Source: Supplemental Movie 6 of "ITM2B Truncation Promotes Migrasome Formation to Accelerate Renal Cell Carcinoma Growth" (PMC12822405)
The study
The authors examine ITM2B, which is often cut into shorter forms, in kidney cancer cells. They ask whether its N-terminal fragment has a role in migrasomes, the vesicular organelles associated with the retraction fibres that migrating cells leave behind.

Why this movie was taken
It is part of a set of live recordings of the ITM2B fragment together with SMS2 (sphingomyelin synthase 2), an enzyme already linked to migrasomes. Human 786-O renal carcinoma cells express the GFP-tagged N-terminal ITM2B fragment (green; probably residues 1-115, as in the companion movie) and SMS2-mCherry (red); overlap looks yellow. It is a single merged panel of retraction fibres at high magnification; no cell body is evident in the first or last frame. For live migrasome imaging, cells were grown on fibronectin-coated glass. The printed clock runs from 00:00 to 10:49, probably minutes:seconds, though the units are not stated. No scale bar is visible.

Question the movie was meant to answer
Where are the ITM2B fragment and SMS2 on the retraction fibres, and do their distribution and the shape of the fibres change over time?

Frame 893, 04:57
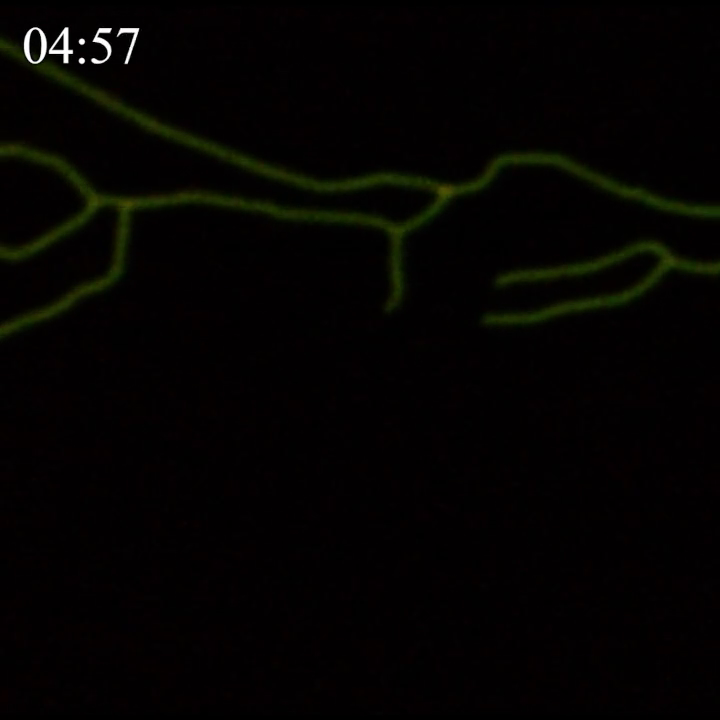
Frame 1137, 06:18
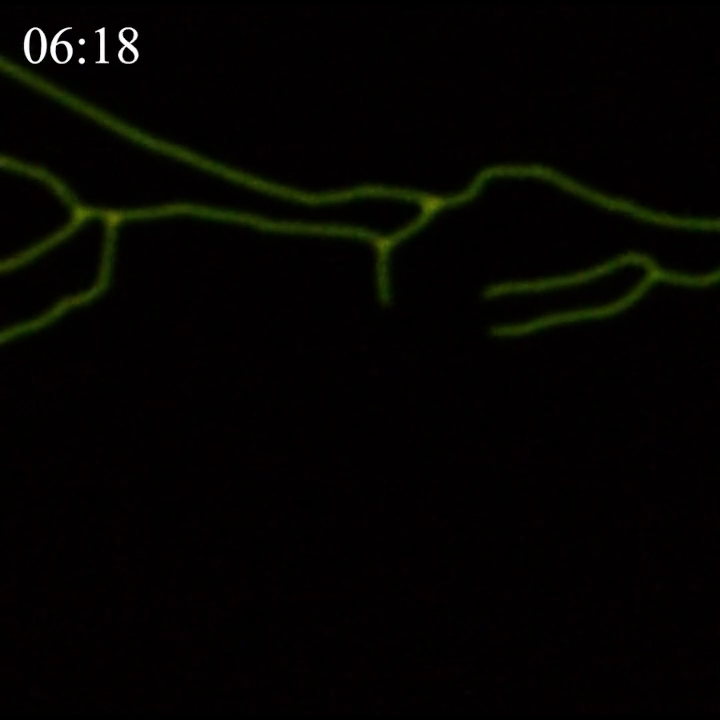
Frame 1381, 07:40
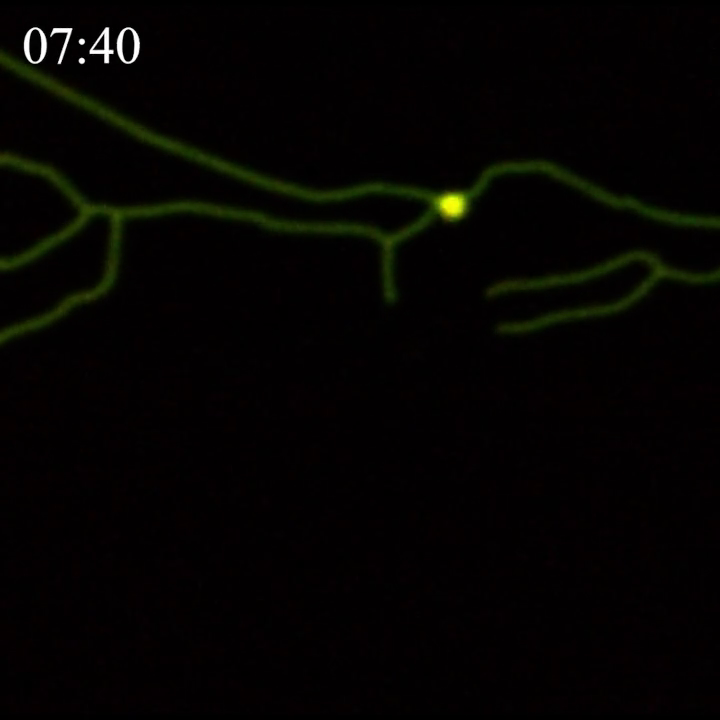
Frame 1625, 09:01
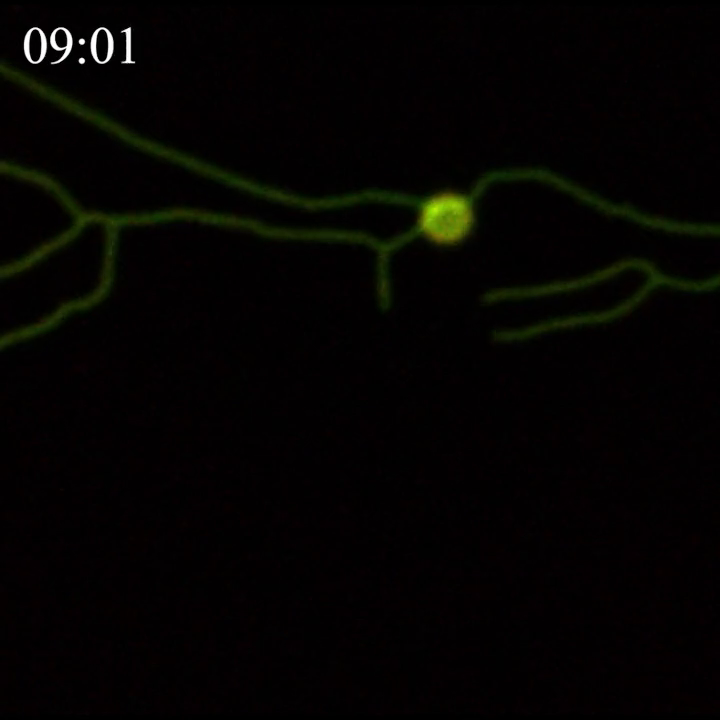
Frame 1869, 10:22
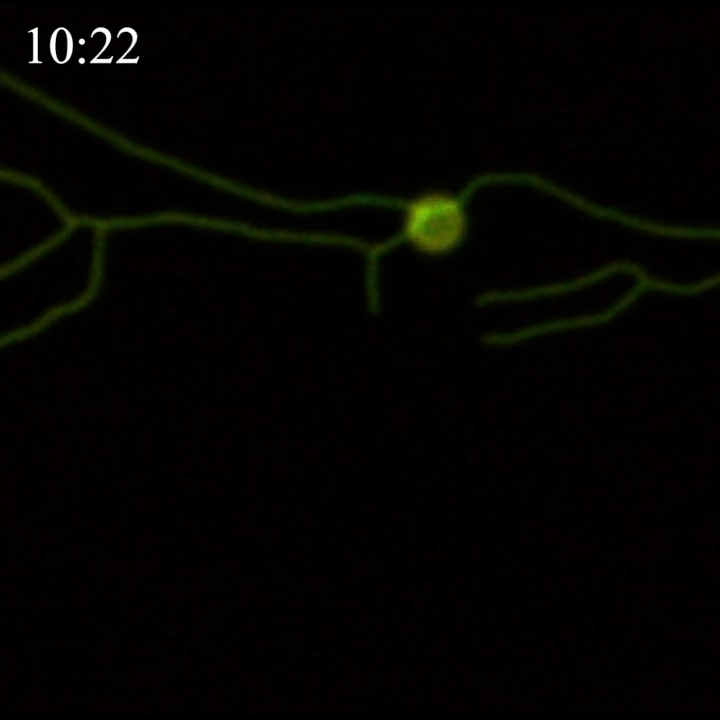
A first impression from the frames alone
The future migrasome is born broad and dim, then abruptly compacts into a smaller, brighter body. Seen: the junction erupts within seconds into a broad, dim swelling (07:17-07:20), widens to 07:38, then within about a second loses roughly 30% of its diameter and becomes much brighter, with total signal hardly changed. Growth then resumes for minutes without draining. Inference: this may be a shape transition, for example from a loose or flattened swelling to a tight sphere, a lipid-domain transition, or a sudden loss of fluid. The compaction separates reversible pools from the stable body, so it may be the commitment step. A jump of a raised body into focus is the main rival.

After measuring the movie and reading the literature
One budding migrasome snaps from broad to compact
In one recorded case, a migrasome forming where kidney-cancer-cell retraction fibres meet was first a broad, dim, evenly filled patch; between two consecutive analysed images it became about a third narrower and nearly twice as bright with little change in total signal, and then grew into a round vesicle.

This is one event, and it did not repeat: ten bodies tracked in Movies 3, 9 and 10 gave no credible step, about six of them cleanly, while the same tracker recovered the step here. Nothing below is claimed for migrasomes in general.

Migrasomes are vesicles that swell from the thin fibres a migrating cell leaves behind. Here one forms at a three-way junction, and the first reader saw it born broad and dim, then suddenly smaller and brighter. The pixels confirm this. The body reaches 35 px in green and 34 px in red. At the next analysed image it is 25 and 22 px. Red peak rises from 133 to 243 while red total falls 10%, though the total had been rising. Green clips, so its total is a lower bound. In red this is the largest downward diameter step of the recording.

Whole-field focus does not explain it: fibres keep their brightness and very nearly their width. The body's red edge is no sharper, and blurring the compact body reproduces the broad one poorly. A change in height of the body alone cannot be excluded from one plane.

Fig. 3H labels this sequence 0, 395, 458 and 564 min. The clock is therefore hours:minutes, and the step took at most about 1.3 min, not one second.

What is untested is the cause. I infer a flattened pouch rounding up with similar membrane. Before the step the body is an evenly filled plateau; later, at the same width, it holds about 1.6 times the signal, which recruitment could also explain. Constant area predicts a diameter ratio of 0.71; measures run from 0.65 to 0.78. A projected shell fits the broad body as well as a disc, and the later dim centre is clear in red but weak in green. Fluid loss remains possible. That the step is the commitment point is not shown: the body had already lasted about 18 min.

In Movie 9, nascent bodies go from triangle to polygon to rounder vesicle by growth; Movie 10 bodies round up gradually.

The paper shows the broad stage but not the step, and in the passages read discusses only swelling. Nearest known is junction bulging at constant area (PMC11900186), which expands rather than contracts; unstable early swellings are known too (PMC9950420; PMC7617726). I found no report of one-step narrowing in seven searches. It merits a volumetric repeat with a lumen dye.

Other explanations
1. Body-only change of height or tilt, e.g. a raised body dropping into the fibre plane: about 23%. FOR: one plane; fibres on the glass cannot report the height of a body; green edge sharpens slightly (8.2 to 7.1 px). AGAINST: red edge width is unchanged, blur of the compact body fits worse than a disc, total barely changes.
2. Rapid fluid loss at constant membrane: about 17%. FOR: narrower with similar signal; the shell fit allows a rounded body before the step. AGAINST: no dim centre before the step. No lumen dye, so not testable here.
3. Label or lipid-domain rearrangement: about 5%. Both labels rise together and the outline shrinks by a third. No lipid-order probe.
4. Processing, gain or splice artefact: about 5%. Fibre brightness unchanged, clock continuous, shift a few px. Against this dismissal: global display changes do occur in Movies 3 (frame 37) and 9 (frame 145), but they hit several bodies at once.

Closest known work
Nearest, opened: PMC11900186. Same: shape transition at a three-way fibre junction at constant membrane area, concave triangle to convex, near-spherical bulge. Differs: there the projection expands as volume rises; here it contracts.
PMC9950420 (opened). Same: two-stage formation, early swellings that may shrink back, later stabilisation with TSPAN4. Differs: no one-frame narrowing with similar total signal in the parts read.
PMC7617726 (opened): review; premigrasomes continuously change shape or shrink back. This covers shape change in general.
PMC12550850 and PMC8706551 (not opened; search text): flattened or adhered lipid vesicles and their shape changes.
PMC12822405 (source, opened).
Left as new: one case of narrowing by about a third with nearly constant signal before inflation.

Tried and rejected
Whole-field focus or gain jump: fibres essentially unchanged. Blur of the compact body as source of the broad one: poorer fit. Disc against shell: did not discriminate. A first automatic scan gave many hits in Movie 3, clustered at shared frames such as 36-38, 561-563 and 570-572, which I read as registration or display jumps; it also flagged another main-movie site at frame 1189 (-0.27, +0.22), which I did not follow up, and its output was cut off before Movies 9 and 10. Back-tracking recovered the step here (-0.33, +0.56 at 1381) but used wrong seeds in Movie 3; repeated with corrected seeds. Remaining flags fell at Movie 3 frame 37 (two bodies, others changing too) and Movie 9 frame 145 (one body; a second also lost diameter there), where the mean colour of the Movie 9 picture also changed. Early tracking of some Movie 3 bodies is unreliable, hence about six clean negatives.

